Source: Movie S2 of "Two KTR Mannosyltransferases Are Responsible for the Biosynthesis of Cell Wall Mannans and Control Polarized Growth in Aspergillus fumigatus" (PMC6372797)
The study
The authors delete, one at a time, three A. fumigatus genes (KTR1, KTR4, KTR7) related to yeast mannosyltransferase genes, and compare the mutants with the parental Δku80 strain and complemented strains for growth, conidia (asexual spores), cell wall composition and virulence.

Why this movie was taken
It follows germination of conidia of the Δktr4 mutant; a companion movie shows the parental strain. Conidia were put in 8-well plates in liquid minimal medium buffered with MOPS (pH 7) at 37°C. Single panel, transmitted light on a Nikon microscope (×40), greyscale, with no fluorescent marker or stain. One picture was taken every 4 min; no clock is printed and the total duration is not stated for the movie. The file contains repeated frames, so frame number does not convert directly to time. Scale bar 10 µm. The round bodies in the first frame are taken to be conidia.

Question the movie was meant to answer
How do conidia lacking KTR4 change in size and shape during incubation, and when, where and in what number do any germ tubes appear?

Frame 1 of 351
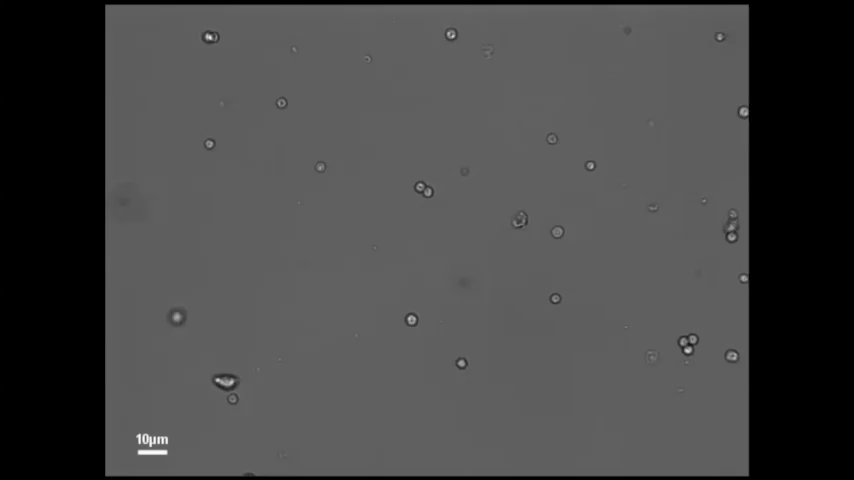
The system is a scattered population of *A. fumigatus* Δktr4 conidia, dormant spores newly supplied with warm liquid medium. Each is a single cell enclosed in a rigid wall of glucans, chitin and galactomannan, which in resting conidia is covered by melanin and hydrophobic rodlets. In wild-type strains, nutrients and water break dormancy: the cell resumes metabolism, takes up water, loosens and rebuilds its wall, and swells evenly (isotropic growth). It then sets up a polarity site where actin and secretory vesicles deliver membrane and wall-making enzymes, and a germ tube emerges.

In yeast, KTR-family proteins are Golgi mannosyltransferases that extend mannose chains; in *A. fumigatus*, Ktr4 (also CmsA) helps build the core mannan of galactomannan (PMC9769593). Losing KTR4 could therefore weaken the wall, and the movie tests whether the cell can still balance turgor against wall synthesis, and confine growth to one site.

At present the conidia are unpolarised. Nearly all are round and about 4 µm across at their dark rims, roughly 5 µm to the outer edge, so slightly above usual resting size, and none bears a germ tube. Most lie singly, with two pairs and a trio touching, probably through their hydrophobic surfaces. The irregular bodies may be debris or damaged cells.

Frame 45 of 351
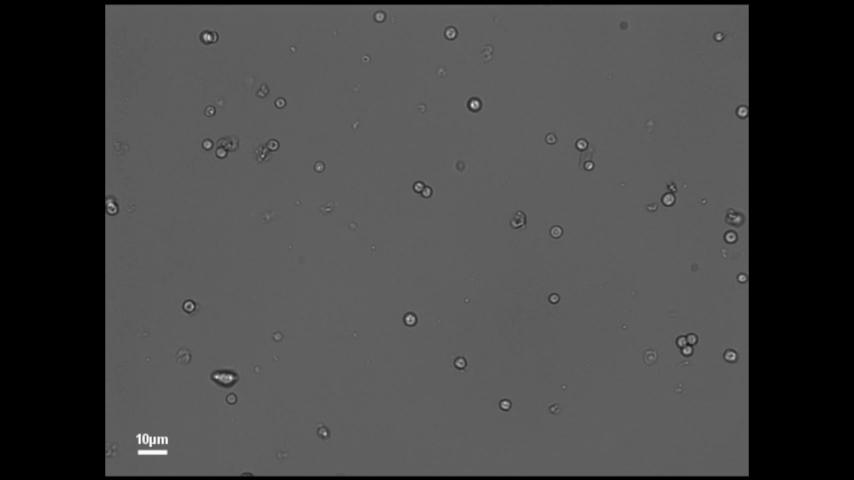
The conidia are still in the pre-swelling phase: none has polarised, and those present from the start keep their round outline and nearly the same diameter. One or two look marginally wider, but by no more than focus could explain. About three of every five frames carry a new picture, so roughly 1.8 h has passed. In wild-type *A. fumigatus* at 37°C in minimal medium, the first conidia swell after about 1 h and others only by 10 h (PMC7825634), so this lag alone does not reveal a Δktr4 defect. Metabolism and wall remodelling have probably restarted without yet changing cell volume measurably.

The cells have become more numerous by sedimentation, not division: a blurred conidium near the left edge sharpens as it reaches the bottom, and others appear fully formed, mostly early in the interval. The first frame therefore undercounted the population. Some conidia lie against irregular material, probably debris; the faint projection on the newly settled conidium was there when it came into focus and does not lengthen, so it is unlikely to be a germ tube.

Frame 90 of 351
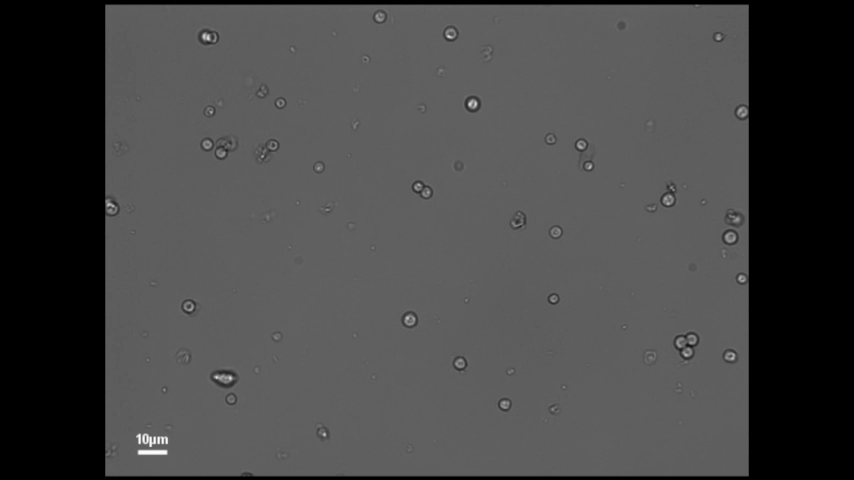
Swelling has now begun in part of the population. Several conidia widen while staying round, notably the one near the centre of the lower field and the one beside the debris at the right edge, each from about 4.5 to just over 5 µm. That small gain would mean roughly half as much volume again. In the trio, the lowest conidium moves away from its neighbours as the cells enlarge, which focus alone would not explain. The change is gradual, with no sudden step.

Many smaller conidia barely change, so exit from dormancy is asynchronous, as is known in this species (PMC7825634). Underneath, the responders are probably breaking down stored trehalose and mannitol, taking up water and adding new wall over the whole surface as turgor stretches it. Without KTR4 the wall still yields evenly here: no conidium bursts, bulges locally or forms a germ tube. About 3.6 h of imaging has passed, a time at which many wild-type conidia would also still be swelling or unchanged.

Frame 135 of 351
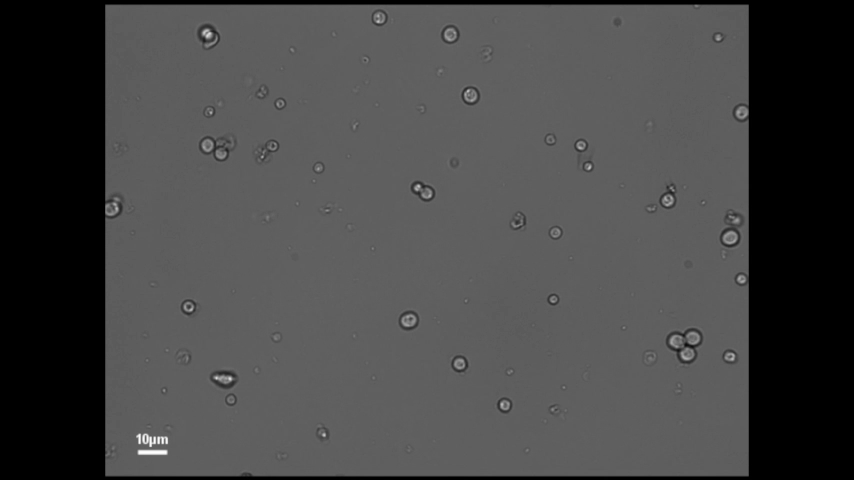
Isotropic swelling is now strong in a subset of conidia, and the population is splitting into responders and cells that remain near resting size. All three members of the trio grow from roughly 5 to 6–6.5 µm, about doubling in volume, and their centres move apart as they press on one another. The lower central conidium and the one beside the debris at the right edge enlarge similarly and now look slightly oval, perhaps an early loss of symmetry. Many small single conidia hardly change.

The swollen cells' interiors become greyer and more granular, consistent with hydration lowering their refractive index and with organelles or vacuoles becoming visible. Their walls are probably being loosened and resynthesised fast enough to contain turgor without KTR4, as none visibly bursts.

No clear germ tube has formed. In the upper-left pair, the lower partner acquires a curved extension late in the interval; this could be a first outgrowth, or a swelling cell sliding around its overlapping neighbour. About 5.4 h of imaging has passed.

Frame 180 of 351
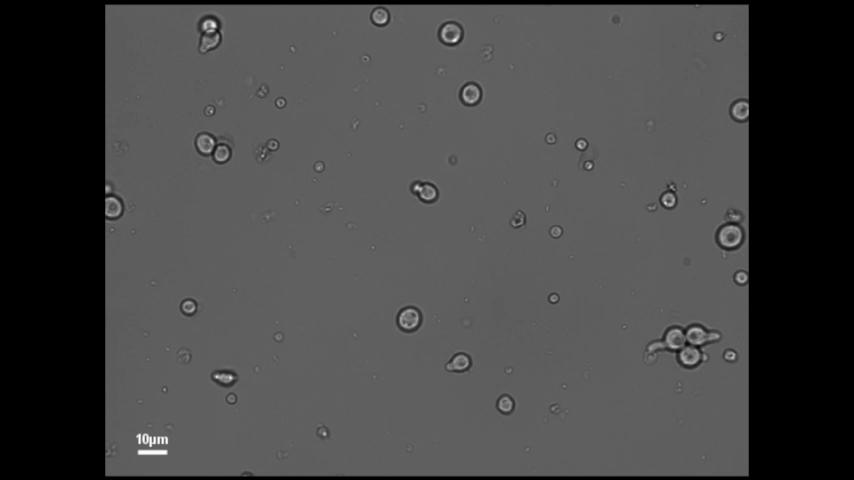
Some conidia have now switched from isotropic to polarised growth. In the trio, the left member bulges first and the right one soon after. Their tubes reach about 6 and 4–5 µm, lengthening from the tip, and both point away from the neighbours. The lower single conidium follows with a short tube. The lower partner of the upper-left pair becomes teardrop-shaped, its point moving outward, which suggests growth biased to one side but not yet a tube. The third trio member ends with only a small bump. Probably a Cdc42-type polarity site now directs actin and vesicles to one patch of wall, so Δktr4 cells can polarise.

Other responders keep swelling without polarising. The lower central conidium and the one at the right edge reach roughly 9–10 µm yet are round, so their earlier oval look was not a lasting loss of symmetry. Size alone therefore does not trigger germination here: the trio polarised at only about 6.5–7 µm. Many small conidia still barely change, and none bursts. About 7.2 h of imaging has passed, close to the first germ tubes at 7 h reported for the Δku80 strain in minimal medium (PMC7825634).

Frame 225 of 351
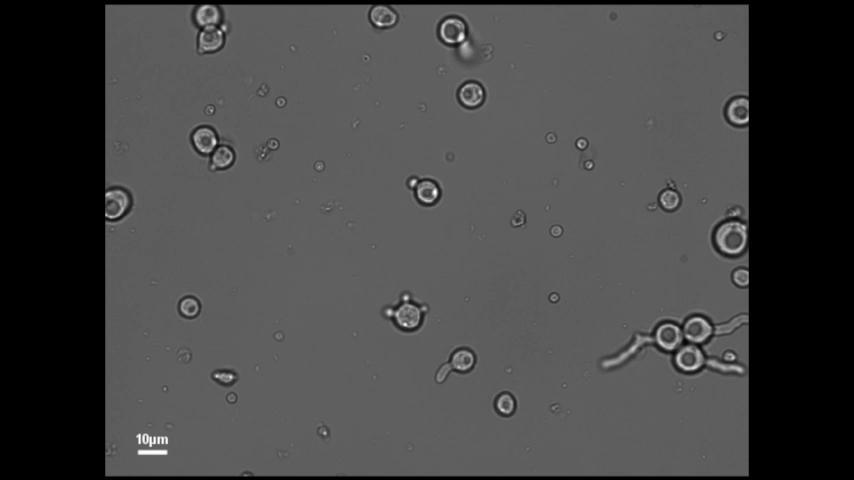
Polarised growth now spreads and takes two forms. All three trio conidia sustain single germ tubes: the left reaches about 20 µm, the right leaves the field, and the third extends its bump to about 12–14 µm, so secretion is probably still focused at these tips. A small angle near the left tube's base may be a young branch. The lower single conidium's tube is slower, about 7–8 µm.

The lower central conidium stays round until late, then puts out at least three short protrusions almost together. This suggests several polarity sites competing without a winner, though local wall failure could also produce blebs; only elongation would confirm germ tubes. The upper conidium sends an outgrowth out of focus, and the lower member of the middle-left pair gains a small bump late in the interval.

The right-edge conidium swells to about 13 µm without a clear tube. In the upper-left pair, the lower body widens around a nearly stationary point, so its polarisation is not sustained there. Many small conidia remain unchanged. About 9 h of imaging has passed.

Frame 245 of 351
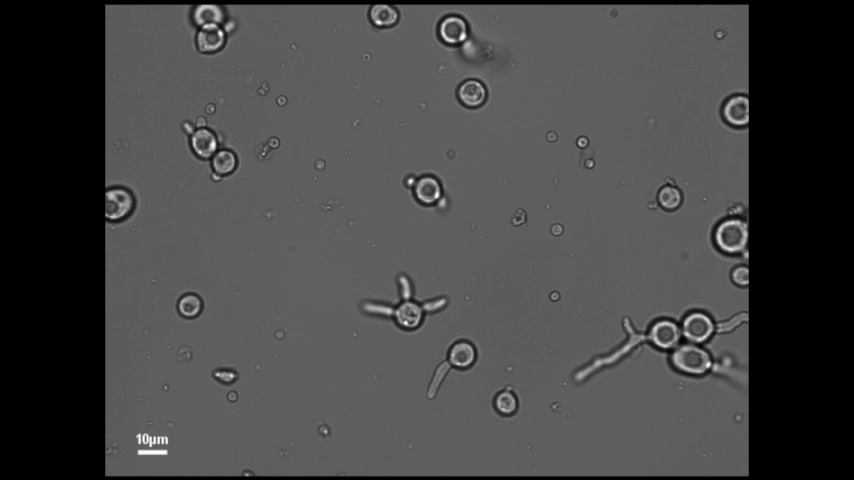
Germination is now often multipolar. The lower central conidium's three protrusions lengthen steadily to about 12, 9 and 8 µm, confirming germ tubes rather than blebs. With none stalling, three polarity sites probably share vesicle supply, instead of one suppressing the others. Its body hardly enlarges, consistent with growth being redirected to the tips.

The left trio member's main tip advances about 10 µm, while the angle near its base becomes a 6–7 µm branch, so a second tip is active close to the conidium. The lower single conidium keeps one tube, now about 13 µm. The third trio member turns oval early in the interval as its tube leaves focus; tilting is likelier than sudden growth.

The upper member of the middle-left pair puts out two short projections, and the central conidium gains one on the side away from its small, unswollen partner. The lower member of the upper-left pair sends a blurred outgrowth from its flank, away from its old point; some of these may be new germ tubes. Several large conidia, including the right-edge one, still lack a clear tube, and small ones stay unchanged.

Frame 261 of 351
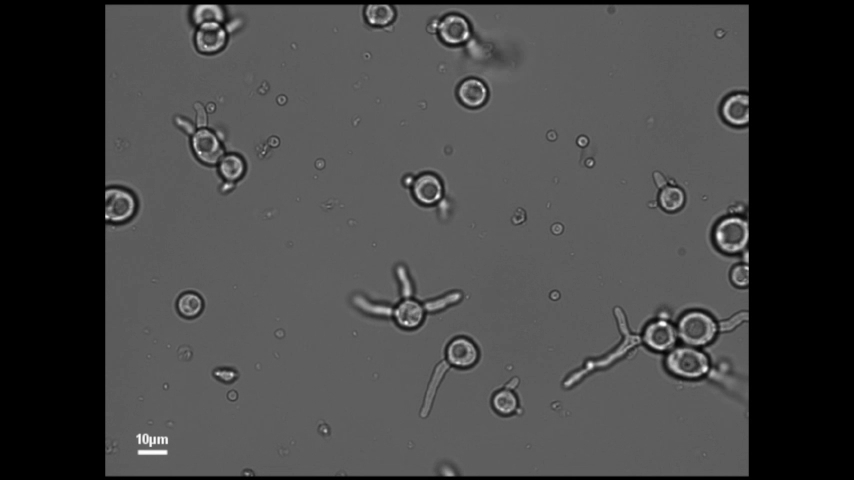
Polarity is spreading to new cells, and new sites are appearing on conidia that already have a tube. The two projections on the upper member of the middle-left pair reach about 8 µm, confirming germ tubes. A smaller conidium toward the right first shows a bump midway and extends it to about 5 µm, and the lower right conidium's tube grows similarly, with a small second bump. Late knobs on the left trio member and on the upper conidium, opposite its blurred outgrowth, may be further sites.

Established tips keep advancing: the three-tubed conidium's arms now measure about 14, 13 and 11 µm, and the lower single tube about 21 µm. The trio's branch gains about 4 µm and its main tip about 5 µm, so both probably still receive vesicles.

The right trio member also widens as its neighbours are pushed apart, so isotropic growth can continue alongside polarised growth. Several large round conidia still lack clear tubes, and the small ones remain unchanged.

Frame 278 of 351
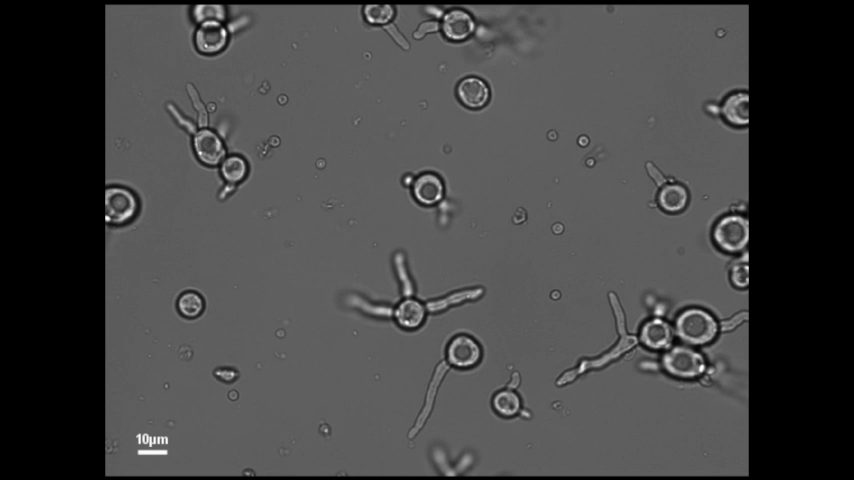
Late germination is catching up among the large conidia, and second poles keep being added. The swollen conidium at the top edge breaks symmetry early in the interval and extends one tube to about 11 µm, while the upper right-edge conidium first shows a projection midway and reaches about 4–5 µm. Their prolonged swelling was therefore delay, not an inability to polarise.

The third trio member gains an outgrowth opposite its first tube, the knobs on the left trio member and upper conidium elongate, and the lower right conidium's second bump now projects. A fresh polarity site can thus form while an older one persists.

Tips now differ in speed. The three-tubed conidium's right arm gains about 7 µm and its upper arm about 4 µm; the trio's branch gains about 5 µm while its main tip adds only about 2 µm. Vesicle supply is probably being shared unequally. Several large round conidia, the central conidium's small partner and the other small ones hardly change.

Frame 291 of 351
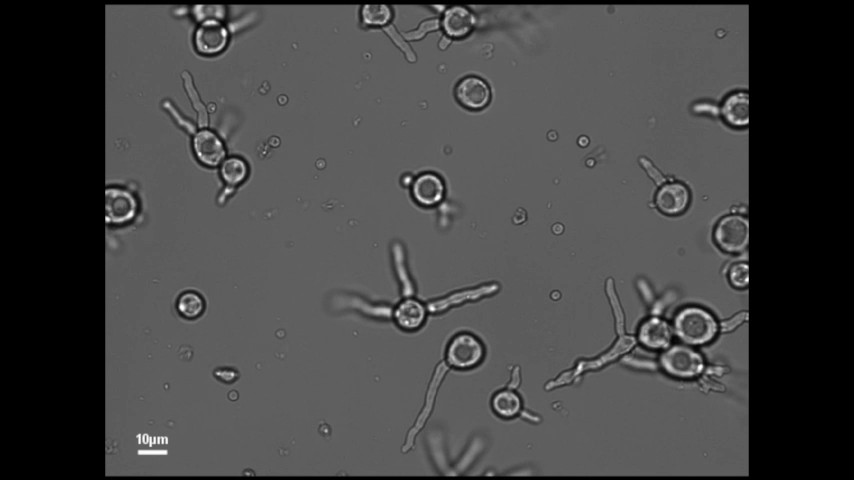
Tip growth continues while polarity sites multiply, but one Δktr4 conidium probably lyses. The most swollen cell, at the right edge and about 16 µm across, loses nearly half its contrast between two successive pictures, at most about 4 min apart, and then stays pale while nearby cells keep theirs. Loss of contents through a failed wall or membrane fits better than a focus change, though no rupture site is seen.

The third trio member extends its newer outgrowth by about 6 µm and, beside its older blurred tube, produces a cluster of short, lobed projections, which suggests neighbouring tips splitting or competing without one dominating. The left member's late knob becomes two diverging arms, so this cell again carries paired tips close to its body. Another short projection appears on the upper conidium, and faint out-of-focus ones on the large left-edge conidium, probably new germ tubes.

Established tips gain mostly 4–6 µm, and the trio's main tip matches its branch again, so its earlier slowing was temporary. The upper right-edge conidium's tube doubles to about 9–10 µm.

The round upper-central conidium rearranges its internal compartments without polarising, so it is likely alive. The small conidia remain unchanged.

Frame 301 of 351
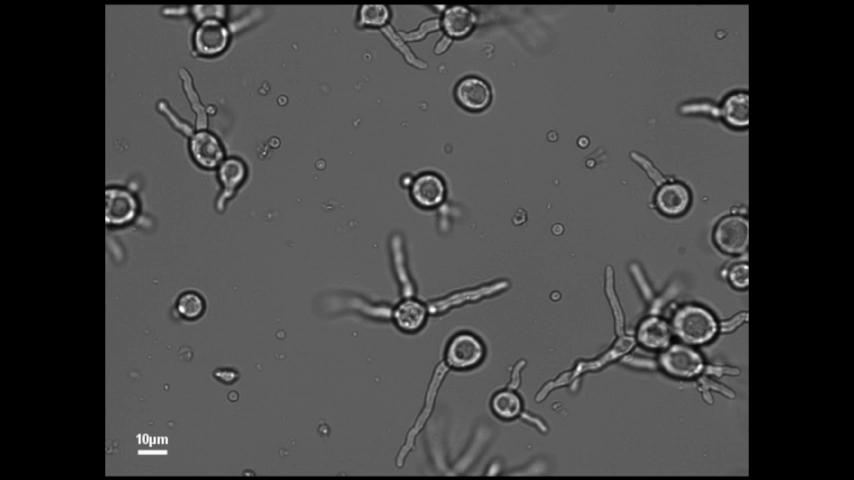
The Δktr4 germlings are shifting from adding poles on the conidium to branching along their tubes. On the trio's main tube, a slight bump at the kink, well behind the tip, extends by about 3–4 µm into a side branch. A new secretion site has probably formed there, because the main tip still gains about 5 µm and the branch near its base about 4 µm. The third trio member's lobed cluster resolves into separate arms, each lengthening by a few µm, so these tips are growing side by side without one winning.

Most other in-focus tips advance 2–5 µm in about 24 min, so the fastest grow at roughly 12 µm/h. The left-edge conidium's faint projections lengthen and another appears, supporting germ tubes. The lower-left single conidium gains a bright spot at its rim and a blurred outgrowth beside it, probably a tube leaving the focal plane. The lower member of the middle-left pair tapers into its tube, perhaps partly by tilting. Late bumps on the right trio member, the lower right-edge conidium and the lower member of the upper-left pair may be new sites.

The upper-central conidium stays round, the pale right-edge one does not recover, and the small conidia remain unchanged.

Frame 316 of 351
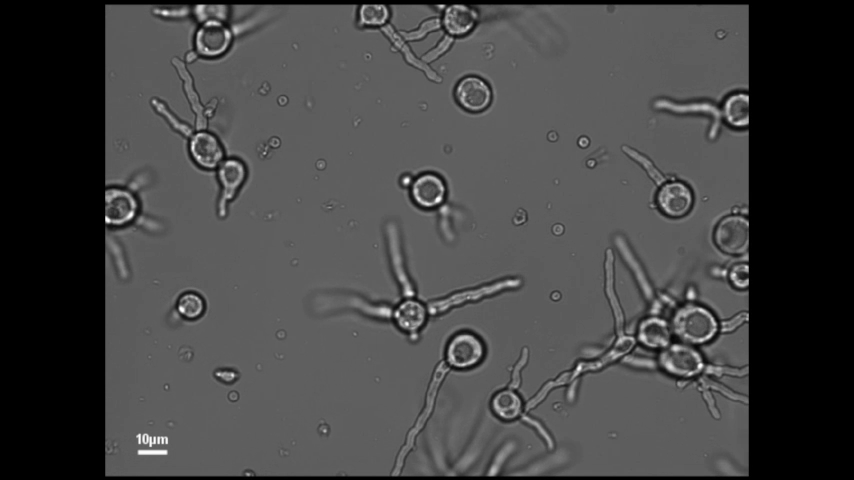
The Δktr4 germlings are now extending and adding growth sites on both conidia and tubes. The suspected bump on the right trio member becomes a clear projection of about 3–4 µm, and the one on the lower right-edge conidium lengthens, supporting new polarity sites. The three-tubed conidium starts a fourth bump midway through while two of its in-focus arms still gain about 4 µm, so an added pole has not stopped the older tips. Beside its main tube's base, the upper right-edge conidium produces a second arm of about 7–9 µm, either a basal branch or another germ tube. A side branch also emerges from a tube of the middle-left pair where a small conidium rests on it, and the lower member of the upper-left pair extends a blunt outgrowth near its old point.

Most clear tips gain 4–6 µm, but one arm of the left trio member and the upper right-edge tube advance about 9–10 µm in about 36–40 min, near 15 µm/h. Vesicle delivery and wall synthesis at these tips are probably vigorous. The trio's main tip reaches the lower right conidium without visible fusion. The upper-central conidium stays round, still rearranging its interior; the small conidia hardly change.

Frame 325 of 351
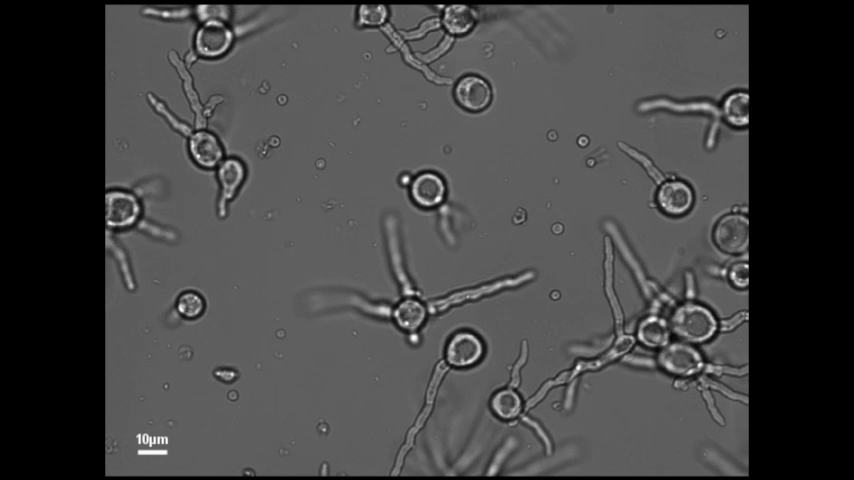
The Δktr4 germlings are mainly lengthening the tips they already have, with polarised growth sustained at several poles per cell. The right trio member's projection roughly doubles to about 10 µm, confirming it as a germ tube. The trio's basal branch gains about 4 µm and its newer side branch about 3 µm, so tips formed at different times are probably all receiving vesicles.

Elsewhere gains are uneven: the upper right-edge tube adds about 6 µm and the three-tubed conidium's right arm about 5 µm, but the lower right conidium's tubes only about 2 µm, and the fourth bump on the three-tubed conidium barely grows. The left-edge conidium's outgrowths sharpen late, showing distinct tubes, though part of their gain may be tilting.

The top-edge conidium's tube reaches the round upper-central conidium without visible fusion. A small projection beside the lower right conidium could be a new bump or the trio's main tip emerging beneath it. The upper-central conidium remains round, and the small conidia are unchanged.

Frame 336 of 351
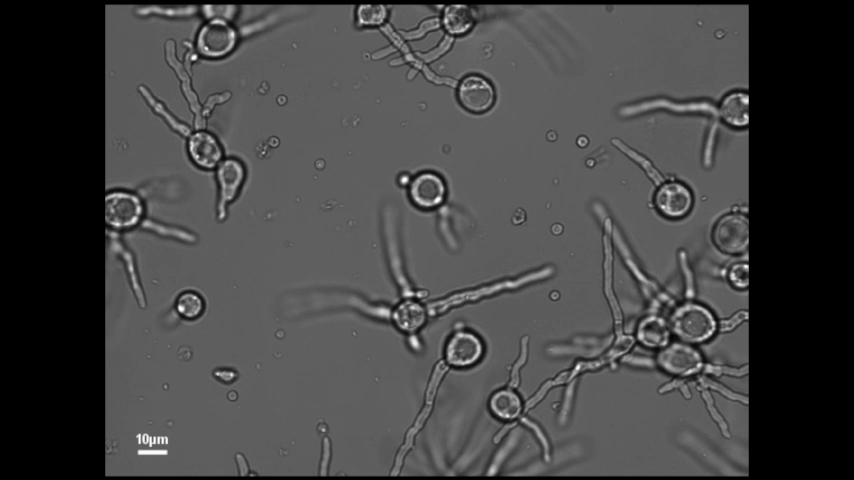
The Δktr4 germlings keep lengthening established tips while adding poles. The long-unipolar lower single conidium bulges late, roughly opposite its tube, perhaps starting a second pole. On the three-tubed conidium the fourth bump, stalled before, becomes a 4–5 µm projection and a fifth, slender one grows beside its upper arm, even as the right arm gains 6 µm or more, so older tips do not suppress these sites.

The trio's basal branch gains about 6 µm and the right member's tube about 7 µm in about 26 min, roughly 14–16 µm/h, implying sustained vesicle delivery. Short arms in the third member's cluster also lengthen. In the upper-left pair, the lower member's blunt outgrowth acquires a bright spot and then a thin side projection, so its growth is disturbed or redirected where it meets a neighbouring tube.

The projection beside the lower right conidium now reaches about 8 µm in line with the trio's main tube, favouring that tip emerging past it over a new bump. Near the top edge, neighbouring tubes cross without visible fusion. The tube touching the upper-central conidium advances little, and that cell shifts about 1 µm away, perhaps pushed; it remains round, its interior still rearranging. The small conidia are unchanged.

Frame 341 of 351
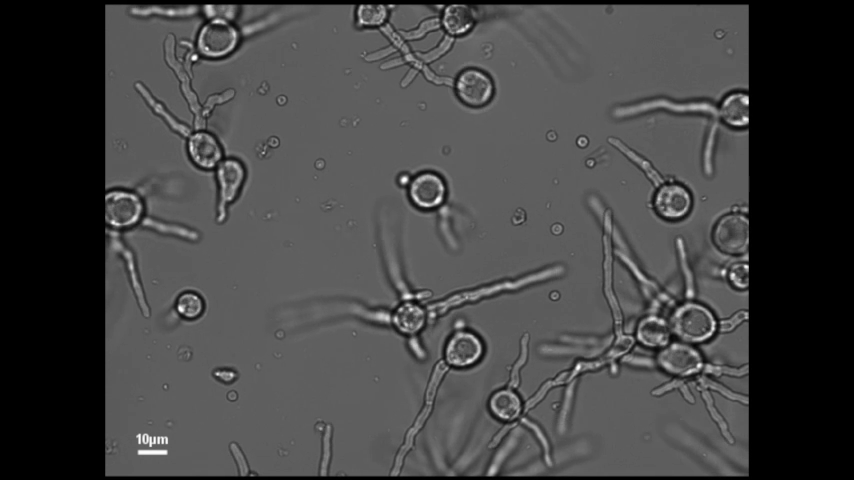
The Δktr4 germlings are sustaining tip growth at nearly all poles and branches. The three-tubed conidium's right arm and its fourth projection each gain about 3 µm, as do the trio's basal branch and side branch, and the right trio member's tube gains about 4 µm. Only about 12 min has passed, so these tips grow at roughly 15–20 µm/h. That old and young tips advance at similar rates suggests vesicle and wall-precursor supply is not yet limiting, even without KTR4.

A small projection on the left trio member's main tube, between its two branches, lengthens slightly and may be another side branch. The lower single conidium's bulge hardly grows, so a second pole there remains unproven.

The upper-central conidium moves about 2 µm sideways across the contacting tube, not directly away from it, so a simple push along the tube's axis is unlikely; sliding or adhesion may contribute. Its large internal compartment breaks up into several, consistent with vacuole remodelling in a live, unpolarised cell. The small conidia stay unchanged.

